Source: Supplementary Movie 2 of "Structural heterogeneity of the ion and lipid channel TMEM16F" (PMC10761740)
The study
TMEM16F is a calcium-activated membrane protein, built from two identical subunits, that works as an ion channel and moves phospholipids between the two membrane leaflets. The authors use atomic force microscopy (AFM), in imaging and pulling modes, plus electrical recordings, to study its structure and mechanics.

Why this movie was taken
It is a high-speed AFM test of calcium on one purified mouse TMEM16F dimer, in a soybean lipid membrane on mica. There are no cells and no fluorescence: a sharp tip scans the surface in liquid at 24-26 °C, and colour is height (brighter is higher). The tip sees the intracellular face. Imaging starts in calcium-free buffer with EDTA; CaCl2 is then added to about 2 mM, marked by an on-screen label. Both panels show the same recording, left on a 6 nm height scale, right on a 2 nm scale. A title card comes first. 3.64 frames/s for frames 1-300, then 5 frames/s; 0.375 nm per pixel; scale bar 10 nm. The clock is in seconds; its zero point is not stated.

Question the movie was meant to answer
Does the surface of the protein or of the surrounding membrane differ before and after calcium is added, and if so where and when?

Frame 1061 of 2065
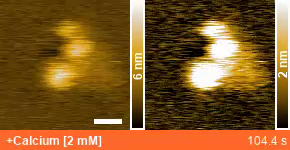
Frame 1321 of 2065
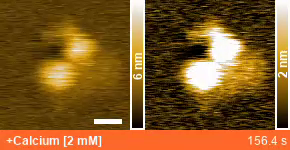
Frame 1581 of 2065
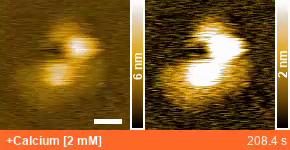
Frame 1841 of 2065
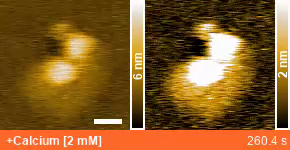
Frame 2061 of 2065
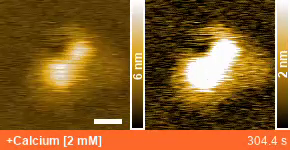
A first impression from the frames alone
The raised membrane moves as a bounded patch between two preferred directions instead of spreading evenly. Seen: the rise lies opposite the dip from 104 to about 175 s, shifts below and outside the lower lobe at 198-222 s, sends a tongue to the image edge at 233-235 s and again near 257 s, and appears as two separate wings at 281 s. At 304 s it is stronger opposite the dip again. Some borders look sharp and nearly straight (198, 222, 257 s). Known: single lipids cross this distance in far less than a second. Inference: a patch that holds together for seconds and repeats its positions resembles a pinned domain or blister with a boundary cost, switching between two attachment sites on the dimer, perhaps one per subunit. Tip dragging is an alternative, but the scan direction is constant and the patch direction is not.

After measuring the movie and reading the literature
Raised membrane patch shifts around one scramblase
In the one calcium-treated TMEM16F dimer filmed, a raised membrane patch about 0.8 nm high reached far out on one side, drew back, regrew on another side, spread between them and finally stood on both; what the patch is made of and why it shifts are untested.

What cannot be known comes first. This is one dimer in one movie. The scan was not rotated, the force was not varied, and no calcium control on bare membrane is supplied. The only other movie, also in calcium, shows no raised skirt (0 of 1). Cause and material are therefore untested.

What is seen is clear. For about 75 s after calcium the membrane 6-9 nm from the protein is level (at most 0.06 occupied in the 180-360 deg sectors). A raised area then grows to about 290 nm2 and 170 nm3. It does not spread evenly. At 140-187 s it reaches out on the flank opposite the dip (0.93) and not at lower left (0.00). At 200-257 s it reaches out at lower left (0.78-0.99). At 258-273 s it fills the bottom between them (0.91). From 275 s two wings stand (0.97 and 0.56) with the bottom nearly empty (0.06). The order is the same in the two outer shells and at three thresholds (frames). After 140 s, 71 of 207 kept frames show the flank alone, 53 lower left alone and 50 both.

Several measurements narrow the first reader's account. Within 4-7 nm the flank stays raised throughout (0.76-1.00), so a narrow rim persists and only the far reach changes sides. The first change is not a move: the flank wing shrinks at about 187 s, some 10 s pass with neither wing, and lower left grows at about 200 s. Volume falls and regrows. Edge fits give 0.8 nm at the flank with a border no wider than the protein's, yet height climbs gradually inward over about 5 nm, so a flat terrace is not shown. One site was revisited once; the peaks lie 110-120 deg apart. Two sites, or one per subunit, are not established.

Simple tip artefacts fit poorly (row correlation 0.02), but single shifts coincide with changes in the protein or dip, so tip or protein involvement in some events stays open.

I favour a thicker lipid region partly wetting the protein (about 40%), with a shallow blister close behind (about 32%). The cholesterol-containing mix and wetting theory (PMC6920788) support the first; the rounded profile and changing volume support the second.

The source paper reports the lift, plots its volume and outlines three placements in Fig. 4e. Figs 2 and 3 and the supplementary legends add nothing on it. What remains new is modest: when and by which route the far reach changed sides in this one dimer.

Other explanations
1. Shallow lift or blister (trapped water or leaflet-area excess from scrambling), about 32%. For: rounded profile, volume falling and regrowing, growth after calcium. Against: similar height of about 0.8 nm at all positions and sizes. The authors name phase transition and/or blebbing.
2. Protein or adsorbed material (partly unfolded domain, loose lipid, detergent), about 13%. For: late volume of protein size (inference). Against: even height over up to about 290 nm2; authors argue against unfolding.
3. Tip effects, about 12%. Parachuting: row-by-row flank-lobe correlation is 0.02, and lower-left and bottom positions are not downstream of a lobe. Tip change: at seven events no feature changed consistently, but isolated changes occurred (lobe area fell z -3.4 and S2 height z -2.5 at 230 s; S1 height z 3.4 at 258 s; S2 height z 2.8 and dip z -4.6 at 275.6 s; dip z -3.2 at 187.6 s), so individual events may involve the tip or protein. Tip pushing of a real patch remains possible (1-3 kBT per tap).
4. Drift correction or line levelling, about 3%: dimer stays within a few pixels after 561 and base is flat.
Dimer and scan axis are both fixed, so the first reader's refuting test (preference following the scan axis) cannot be done.

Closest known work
Nearest: PMC10761740 (opened, source): same patch, volume curve and three outlined placements. Left as new: timing and route of the changes (retraction and regrowth at 187-200 s, spread through the bottom at 258-273 s, two separate wings from 274 s).
PMC6920788 (opened): theory of ordered lipid wetting a membrane protein, shape-dependent; radial domain, no one-sided or side-changing patch, no imaging.
PMC6957514 (opened): HS-AFM of calcium plus annexin-V thickening membrane by 0.2-0.3 nm; cites 0.2-1.0 nm between phases; under a protein lattice.
PMC6355197 (opened): afTMEM16 cryo-EM; static bending and thinning.
PMC9095706 (opened): TMEM16 thins membrane at the groove, local thickening at the dimer cavity; static, smaller scale.
PMC12412613 (opened): HS-AFM line tension of FocA/GlpF clusters, not lipid patches.

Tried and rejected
One body carrying its volume between sites: rejected. Flat terrace: weakened by the inward profile. 'The flank empties': wrong for the near shell, true only for the far reach. Clear valley in the pooled angle map: 0.12 in the 6-9 nm shell but only 0.40 in the 4-7 nm shell. Near-shell state sequence flickers often rather than showing clean dwells. Centroid angle: unimodal-to-broad and misleading once two wings exist. Random-walk null (p below 0.004) used hand-chosen width and limits and is not used as proof. E-SW exchange: correlation -0.48, detrended -0.37, moderate. Protein motion as a shared trigger: no consistent change at seven events, isolated ones listed under rivals. Straight edges: inconclusive. First Movie 1 measurement failed in code and was redone.

